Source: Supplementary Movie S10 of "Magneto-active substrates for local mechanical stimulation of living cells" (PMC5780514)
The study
The authors embed iron-coated silicon micro-pillars in a continuous layer of soft, fibronectin-coated PDMS. Electromagnets tilt the pillars, locally deforming the surface under nearby cells. Fluorescent beads under the surface allow traction force microscopy (TFM).

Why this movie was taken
It follows one NIH3T3 mouse fibroblast expressing vinculin-eGFP, near a pillar, through a dynamic stimulation protocol. Left: vinculin-eGFP, epifluorescence. Middle: beads during acquisition (green) over the reference bead image taken after cell removal with the pillar at rest (magenta); coinciding beads look white. Right: apparently the TFM stress map (brighter, higher stress) with arrows for stress vectors and the cell contour in green; the available caption does not describe this panel. One frame every 4 s, about 30 min; clock in min:s. Protocol in the methods: 10 min rest, 5 min of 0.25 Hz actuation, 15 min rest (the movie caption says 10 min of actuation, which does not fit the 30 min total). Scale bar 10 µm.

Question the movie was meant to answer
How, if at all, do the cell's shape, edge activity and traction stresses change during and after local cyclic deformation of its substrate?

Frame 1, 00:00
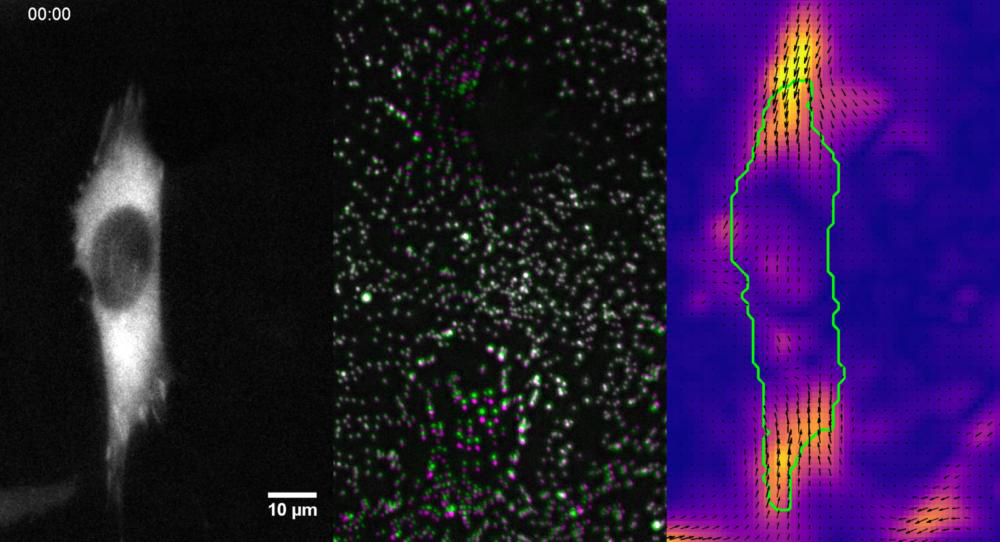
This fibroblast is already pulling on its substrate before any stimulation. It is a spindle-shaped cell under tension along its long axis. In such cells, myosin II contracts actin stress fibres, integrins grip the fibronectin, and vinculin links talin to actin and strengthens adhesions under load. Pulling at the two ends should nearly balance, so the cell can stay stretched without moving.

The frame fits that picture. Stress is concentrated at both ends with the arrows pointing inward, and beads there are displaced from their cell-free positions while many beneath the cell body still coincide. Because the protocol starts at rest, these displacements should be the cell's own work rather than the pillar's. Vinculin-eGFP forms streaks at the tapered ends and along one flank near the lower end, probably focal adhesions aligned with the pull. Most of the signal is a diffuse cytoplasmic pool, brightest where the cell is probably thickest, and largely excluded from the nucleus.

The highest stress extends past the upper tip, perhaps because the contour misses thin protrusions, or through TFM blur or an unlabelled neighbour. The bead-poor patch beside the upper end probably marks the pillar. Its tilting will test whether a local, cyclic deformation changes this established force balance, the adhesions or the edges.

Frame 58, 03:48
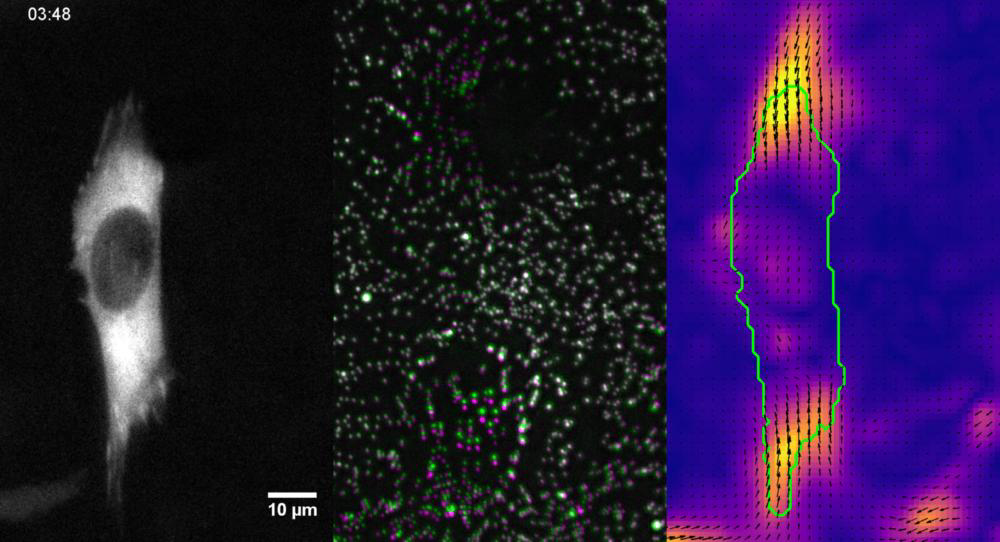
The resting fibroblast keeps its overall tension while slowly shifting where it pulls at the upper end. The stress peak there, initially just beyond the outlined tip, moves toward the cell body and now lies largely inside the contour, while the faint vinculin-eGFP tip draws back by roughly 1-2 µm. Probably the most distal adhesions are weakening or sliding inward, passing load through the actin bundles to adhesions farther back. This favours the idea that the outer stress came from thin protrusions of this cell, though it does not exclude a neighbour.

The lower end still pulls in the opposite direction with similar strength, and the spindle shape and nucleus barely change, so contractility appears sustained. The side lobe near the presumed pillar comes and goes, which probably reflects poor stress reconstruction where beads are sparse. By the methods timing, stimulation has not begun, so this slow remodelling is part of the cell's baseline.

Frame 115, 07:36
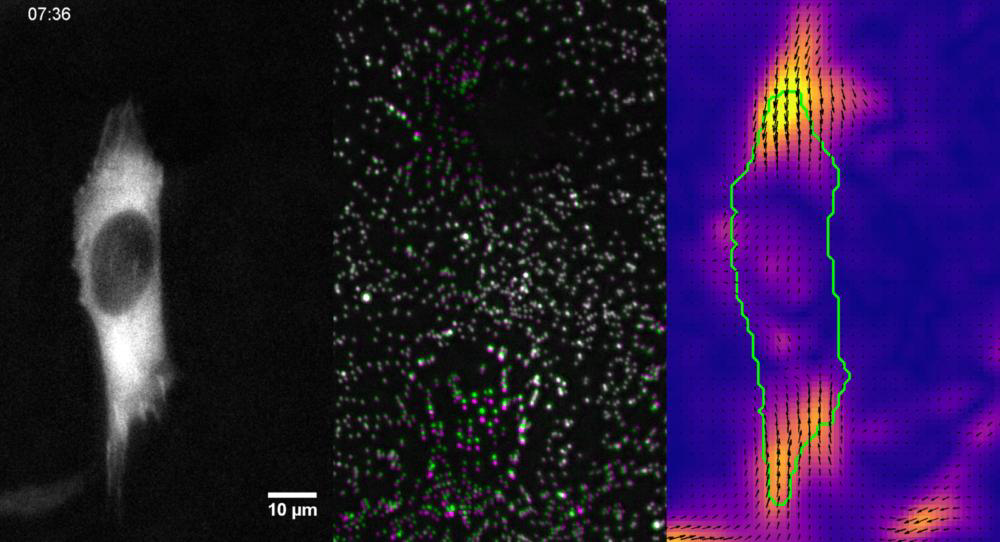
The fibroblast keeps both ends loaded while traction at the upper end goes on creeping inward. The centre of the upper stress shifts roughly another 1-1.5 µm toward the cell body, and the faint tip recedes by about 1 µm with it. Beads beyond the tip relax toward their cell-free positions while those nearer the cell body stay displaced. Load is therefore probably still passing from the most distal adhesions to ones farther back, although a fading eGFP signal could also shrink the outline. The lower end still pulls in opposition, with stress fluctuating but no clear trend.

On the flank beside the nucleus, away from the pillar, a small protrusion gradually smooths out and the weak stress patch there fades a little. This probably reflects minor adhesions weakening, too small to upset the main tension axis.

The lobe toward the presumed pillar still flickers without matching edge or vinculin changes, which supports a reconstruction artefact. By the methods timing this is still rest, so these edge and traction changes set the baseline for judging stimulation.

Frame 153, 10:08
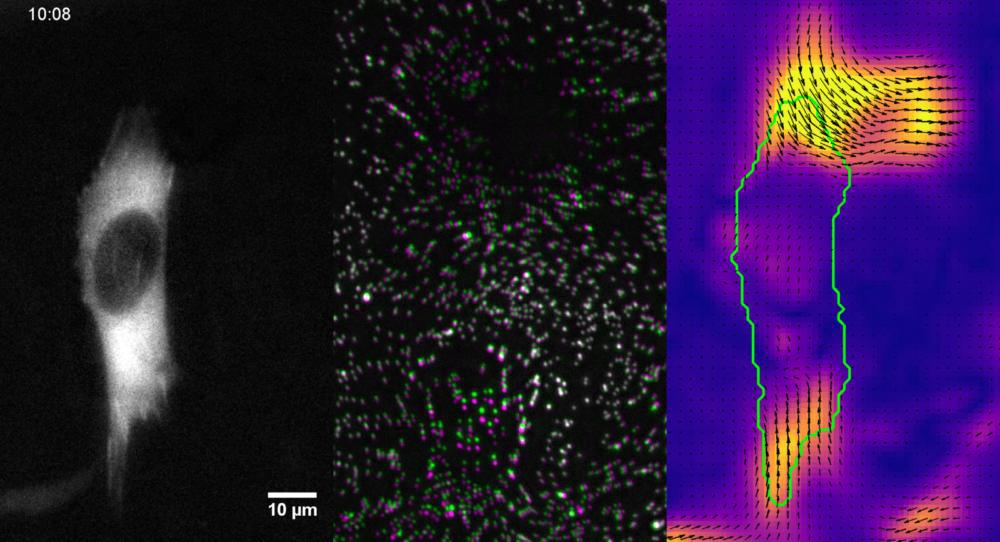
The fibroblast holds its resting balance until 09:56. At 10:00 the pillar tilts for the first time and drags the substrate sideways under the cell's upper end; it is released at 10:04 and tilts again, farther, at 10:08. Beads around the bead-poor patch are displaced well beyond the cell in the tilted frames, confirming that it marks the pillar, and the onset fits the methods' 10 min of rest.

Each tilt carries the cell's upper end toward the pillar by roughly 1-2 µm within a single 4 s frame, and most of that shift is undone at 10:04, while the lower end hardly moves. Baseline edge changes took minutes, so this is most likely passive: the adhesions keep their grip and the cell body leans with the surface.

The intense stress over the pillar, pointing away from the cell, is mainly the pillar's push on the elastomer. The diagonal arrows at the upper end probably mix this with the cell's own pull. The lower end, far from the pillar, shows little change in traction, so there is no sign yet of a cell-wide contractile response. Vinculin streaks look softer during tilt, but a focus shift could explain that.

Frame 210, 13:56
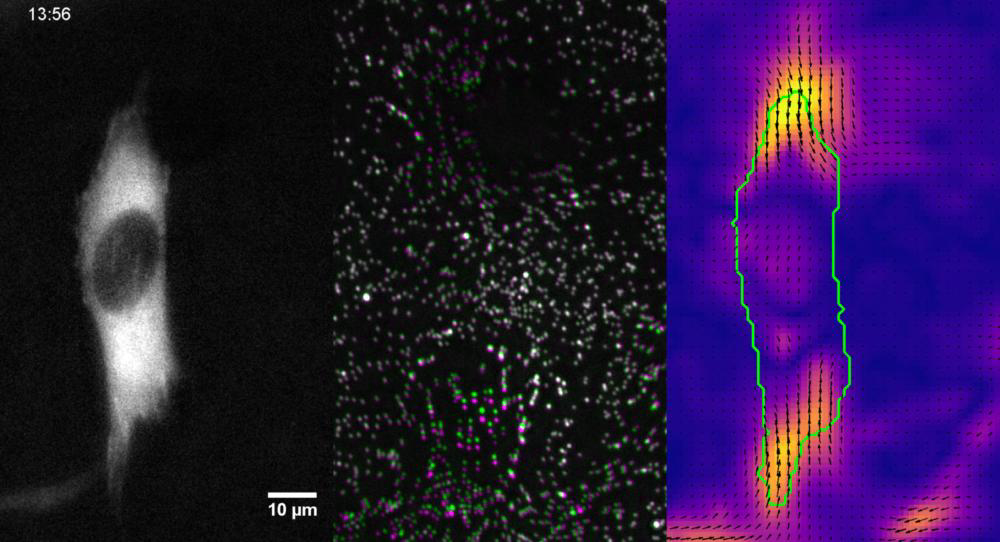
The fibroblast is being passively stretched and released at its upper end while its own contractile axis persists. The images alternate strictly: in one frame that end leans toward the pillar and the stress turns diagonal, and in the next the cell swings back and the inward, axial pull returns. This reversal supports adhesions that keep their grip on an elastic surface. It is not quite complete: from about 10:36, beads beneath the upper end and on the pillar's cell-free side both stay roughly 0.3 µm toward the tilt in rest frames. Elastomer creep or residual magnetisation explains that better than the cell does.

Two slower changes are probably cellular. On the flank beside the nucleus, away from the pillar, the edge draws in slightly and the weak stress patch fades almost to background, faster than it did at rest, so minor adhesions may be letting go. At the upper tip a thin process emerges from about 12:20 and reaches some 4 µm beyond the old tip by 13:32. The eGFP image is losing sharpness meanwhile, so new growth is likelier than better focus.

In rest frames the lower stress becomes slightly more concentrated without growing in total, so no cell-wide reinforcement is evident. The swirling stress over the pillar at 12:00 is probably a reconstruction artefact.

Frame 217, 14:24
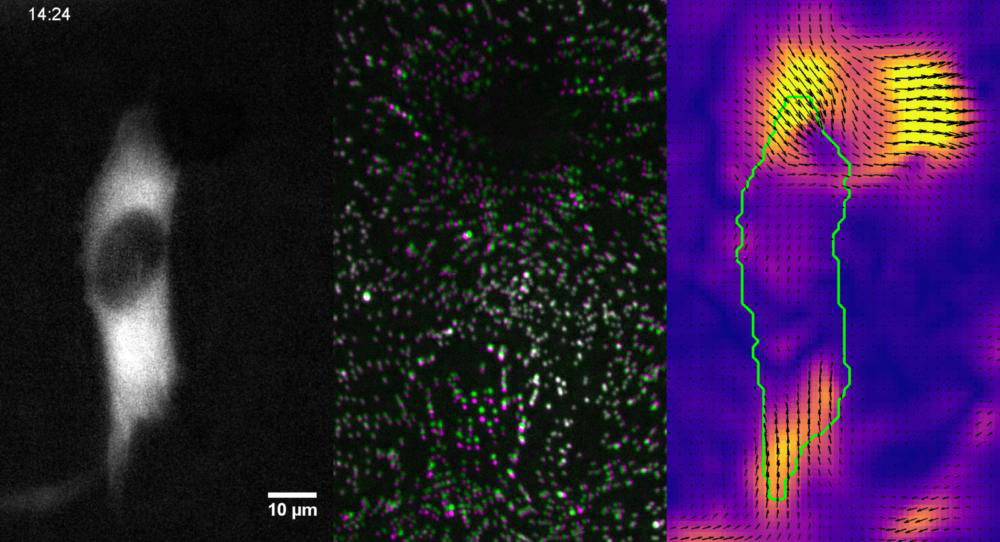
The fibroblast is being sheared and released elastically, with no visible contractile response building up over this half minute. At 14:00, 14:08, 14:16 and 14:24 the tilted pillar pulls the upper shoulder about 2 µm toward it. At 14:04, 14:12 and 14:20 the surface is near rest and the cell returns to much the same outline, with a similar inward, axial traction peak. Such repeatable recovery within one 4 s frame is too fast for adhesion turnover, and suggests that the adhesions stay attached and neither slip nor strengthen measurably.

The upper edge of the nucleus also leans toward the pillar, by less than the shoulder, so the strain fades along the cell, through the substrate and probably the cytoskeleton too. The lower end keeps pulling as before.

At 14:24 stress over the pillar broadens and a low-stress pocket appears at the shoulder. The same pattern came and went once before, at 12:56, so a different tilt phase or bead-tracking error is likelier than adhesion release. The new thin tip process persists; it is clearer near rest because focus softens with each tilt.

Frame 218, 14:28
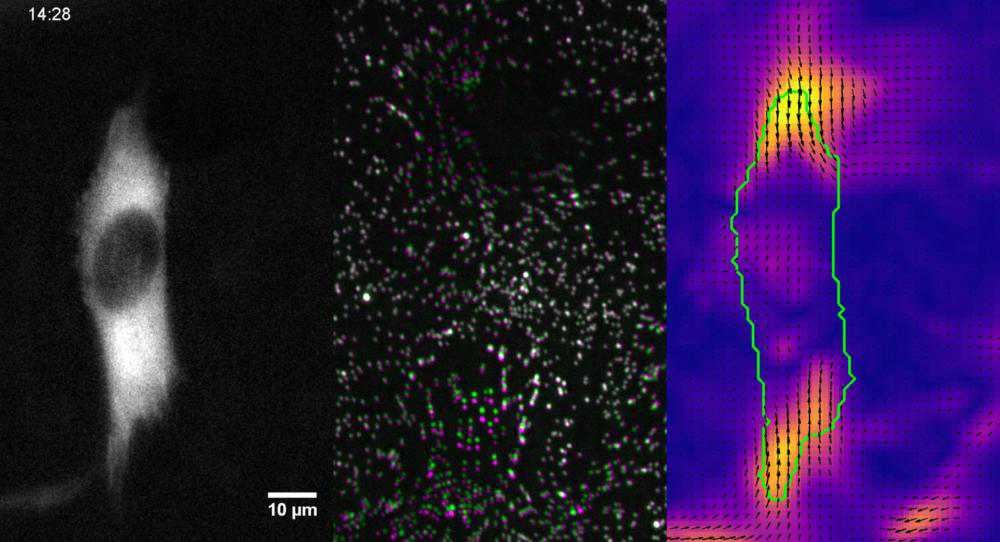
The fibroblast recoils with its substrate as the pillar returns close to rest, and its own contraction again dominates the stress at the upper end. Within one 4 s frame the shoulder swings back by about 2 µm, the upper nuclear edge follows by less, and most beads around the pillar realign. Beads near the cell tip stay displaced, and the traction there turns from diagonal to inward along the cell axis, so the adhesions are still loaded by the cell itself.

The low-stress pocket at the shoulder is gone and inward traction runs along that flank. Such immediate recovery argues against adhesion release at 14:24, and fits pillar-driven and cell-generated stresses partly cancelling there, or a tracking error. The weak stress remaining toward the pillar fits a small residual substrate shift, since beads on the pillar's cell-free side are still about 0.3 µm off their rest positions.

The lower end pulls as before, so over this release the cell shows neither reinforcement nor loss of tension.

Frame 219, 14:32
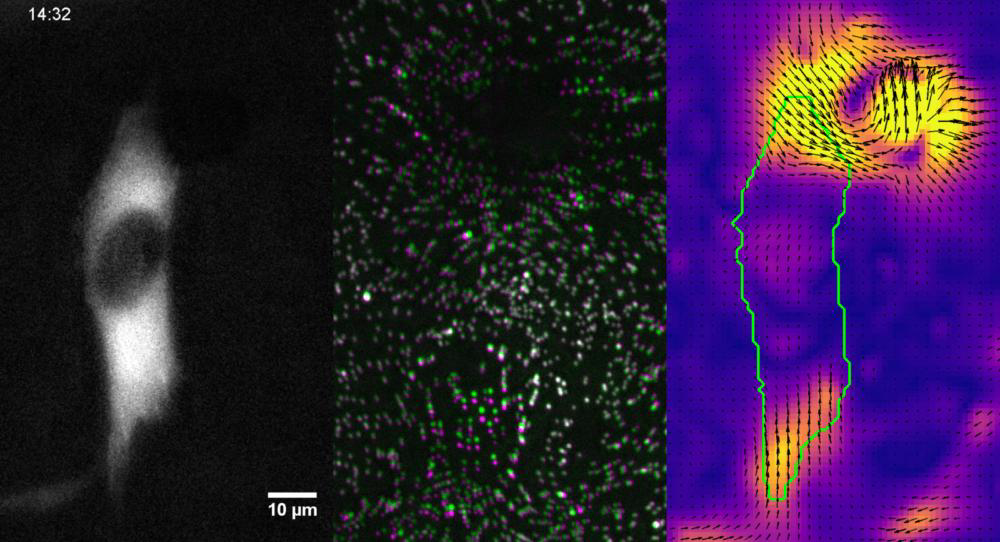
The fibroblast is dragged toward the pillar again as the substrate beneath its upper end is re-tilted, another passive deformation rather than active movement. Beads all around the pillar separate from their rest positions, including on the far side where no cell is visible. Within one 4 s frame the upper shoulder shifts by about 2 µm and the upper part of the nucleus by roughly 0.9 µm, while the lower nuclear edge moves only 0.2-0.4 µm and the lower cell end still less. The nucleus therefore leans, probably sheared through its links to the cytoskeleton and the substrate below.

Traction at the upper end turns from axial to diagonal, again mixing pillar load with the cell's own pull. This time stress runs unbroken across the shoulder, and low-stress pockets lie outside the outline, within a swirl near the pillar. That further weakens the adhesion-release reading of 14:24 and favours tilt phase or poor bead tracking.

The lower end keeps its inward pull with no clear change, so contraction has not visibly responded to this stretch.

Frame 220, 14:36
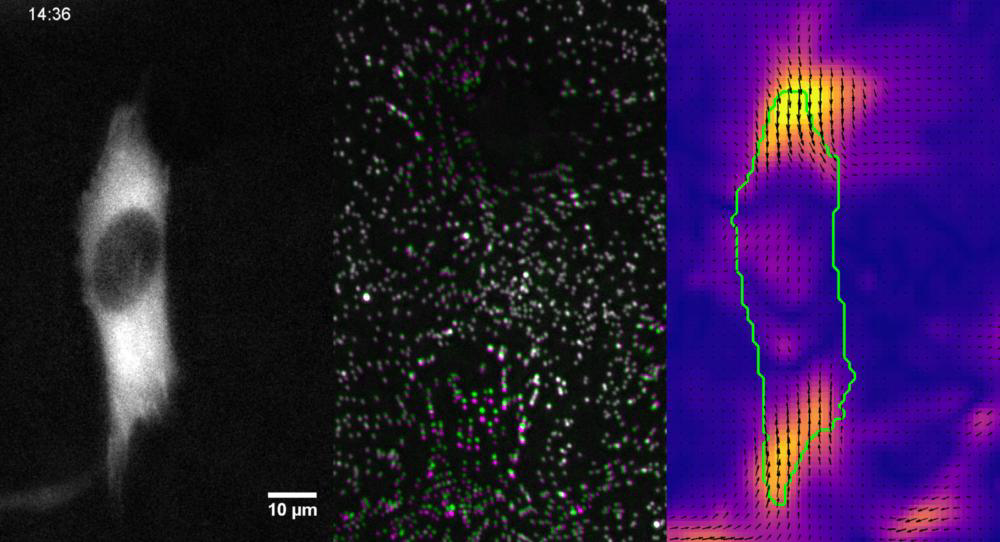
The fibroblast springs back with its substrate again, and its own myosin-driven pull is once more the main load at the upper end. Beads around the pillar realign, including on its far side, and the swirling stress there disappears, as expected if the pillar and poor bead tracking caused it. Beads near the cell tip remain displaced, and traction there points inward along the cell axis, so the adhesions are still holding tension.

Within one 4 s frame the shoulder returns by about 2 µm and the upper nuclear edge by roughly 1 µm, so the nuclear lean is also largely reversible. Vinculin-eGFP streaks and the thin tip process look sharper again, which favours a focus shift or motion blur during tilt over vinculin leaving and rejoining adhesions.

The traction extending past the tip on the pillar side is axial, so it probably reflects cell pull blurred by sparse beads, or thin processes. The lower end keeps its pull, with no visible reinforcement or relaxation.

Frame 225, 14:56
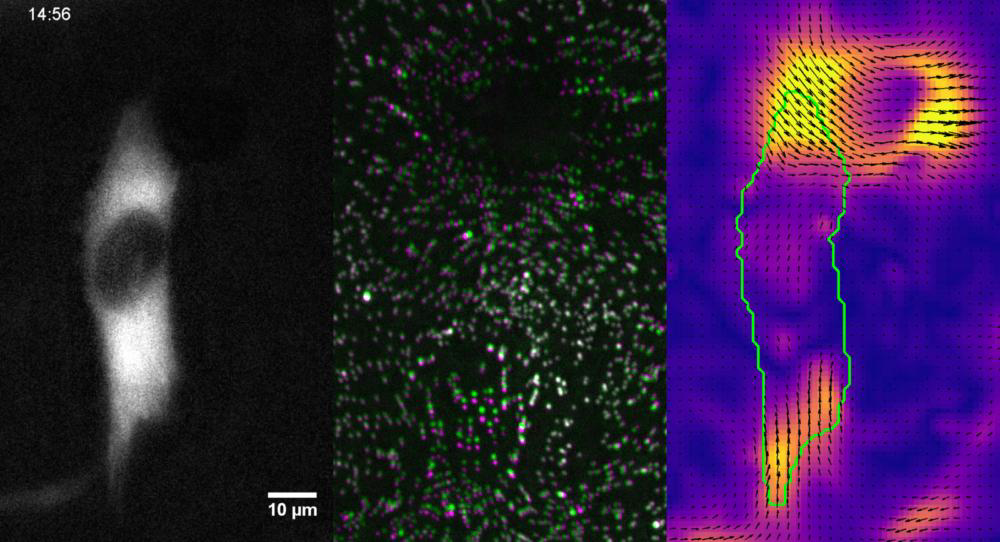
The fibroblast goes through two more stretch-and-release cycles without visibly adapting: its upper end is carried toward the pillar at 14:40, 14:48 and 14:56, and recoils at 14:44 and 14:52. The shoulder moves by a similar distance each time and the axial pull returns at each release, as expected for a largely elastic cell-substrate unit with firmly held adhesions. Vinculin-eGFP shows no lasting gain at the ends, though its image has lost sharpness since actuation began, and the lower end pulls as before. Neither adhesion growth nor whole-cell contraction is evident.

The images still follow an apparent 8 s tilt-rest cycle. A true 0.25 Hz cycle sampled every 4 s should always show the same phase, so perhaps the magnets switch state every 4 s.

The stress past the tip on the pillar side, broad at 14:36, is nearly absent at 14:44 and partly back at 14:52. That variability favours small residual tilt or sparse-bead error over steadily pulling processes. A low-stress pocket near the pillar accompanies all three tilts but was missing from some earlier ones, including 14:24, so loading geometry and bead tracking probably both shape it.

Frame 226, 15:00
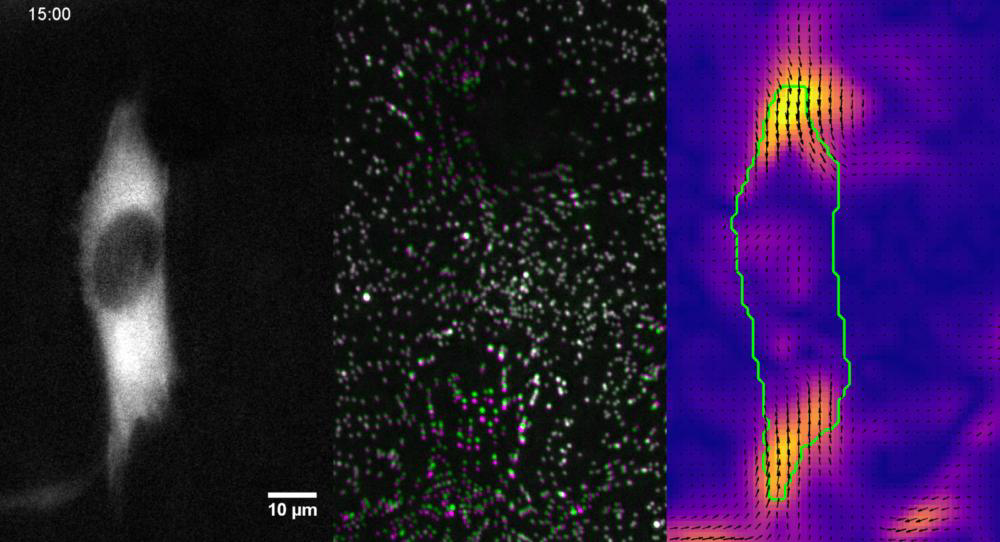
The fibroblast recoils once more as the pillar returns close to rest, and its own contraction again dominates the load at the upper end. Within this 4 s frame the shoulder moves back by about 2 µm and the upper nuclear edge by roughly 1 µm, while beads around the pillar realign to within about 0.3 µm. Beads near the tip stay displaced and the diagonal stress becomes inward and axial, so five minutes of cyclic shear have not broken the grip of these end adhesions. The flank away from the pillar is different: its weak stress patch, present at rest, is now almost gone.

The small stress spot beside the nucleus at 14:56 vanishes with the tilt, so it was probably not a stable adhesion. A lobe beside the tip on the pillar side remains, pointing along the cell axis, with its source still unclear. The lower end pulls much as before.

By the methods timing, actuation should end about now, but this release looks like earlier ones. Only continued rest in later frames can confirm it and reveal any slower response in contractility or edge activity.

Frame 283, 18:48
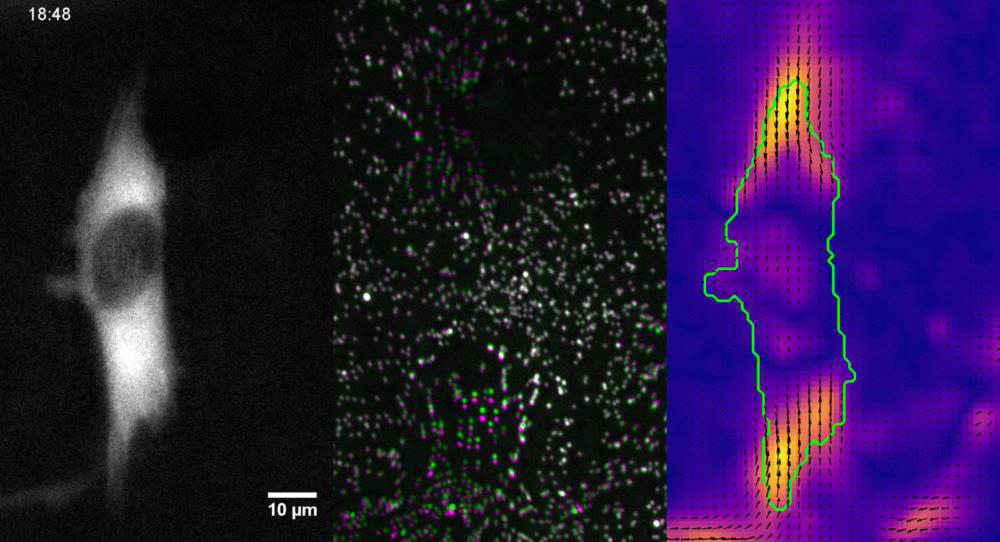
The fibroblast, back at rest, extends its edges at several places while its main contractile axis stays loaded. Actuation ended after 14:56: 15:04 would have been tilted had the alternation continued, yet the cell stays near rest. The residual bead shift beside the pillar decays over about three minutes, which fits slow elastomer recovery.

On the flank beside the nucleus, away from the pillar, a first small spike, faint at 15:00, is clear by 15:16. A second, blunt process starts just below it at 16:12-16:36, grows 6-7 µm by about 17:50, then shortens slightly. Both lie where the flank's traction faded during stimulation. The thin process at the upper tip also lengthens, by several micrometres by 17:36. Local actin assembly probably drives this, although a pressure-driven bleb is possible for the blunt one. It carries little resolved traction; the eGFP image is now soft, so absent vinculin streaks say little. Stretch may have prompted these protrusions, but this flank also remodelled before stimulation, so timing alone cannot show cause.

The upper end keeps its axial pull, though its region of highest stress starts to shrink from about 16:36. The lower end is unchanged, so no reinforcement is evident.

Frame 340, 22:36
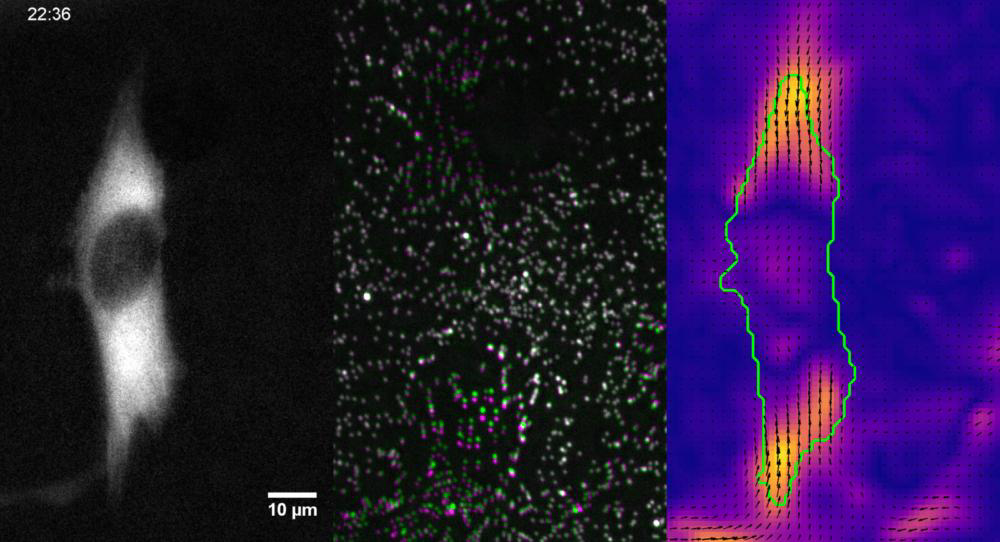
The fibroblast's side process thins while its end largely holds its place, and the upper tip advances as its stress peak weakens. The flank process loses most of its brightness by about 20:40 and its outline draws in by about 3 µm, but a faint strand still reaches nearly as far as before. Cytoplasm has probably drained back and left a thin remnant, perhaps held by weak adhesions. Its lifetime of more than five minutes makes a bleb less likely, since blebs in other cells usually retract within one or two minutes (PMC4632591). It shows no resolved traction, and focus is too soft to judge vinculin.

The upper end keeps its axial pull, and its outlined tip moves outward by roughly 2-3 µm by about 21:30, so protrusion is not confined to the flank. Meanwhile the region of highest stress there shrinks to a small remnant, although the total upper-end stress falls by only a few percent. The lower end holds, so this is a mild local relaxation or spreading of load rather than a cell-wide loss of contraction. The pillar-side lobe spreads and recedes without matching edge changes, so sparse-bead error remains likely. Seven minutes after actuation, no reinforcement is evident.

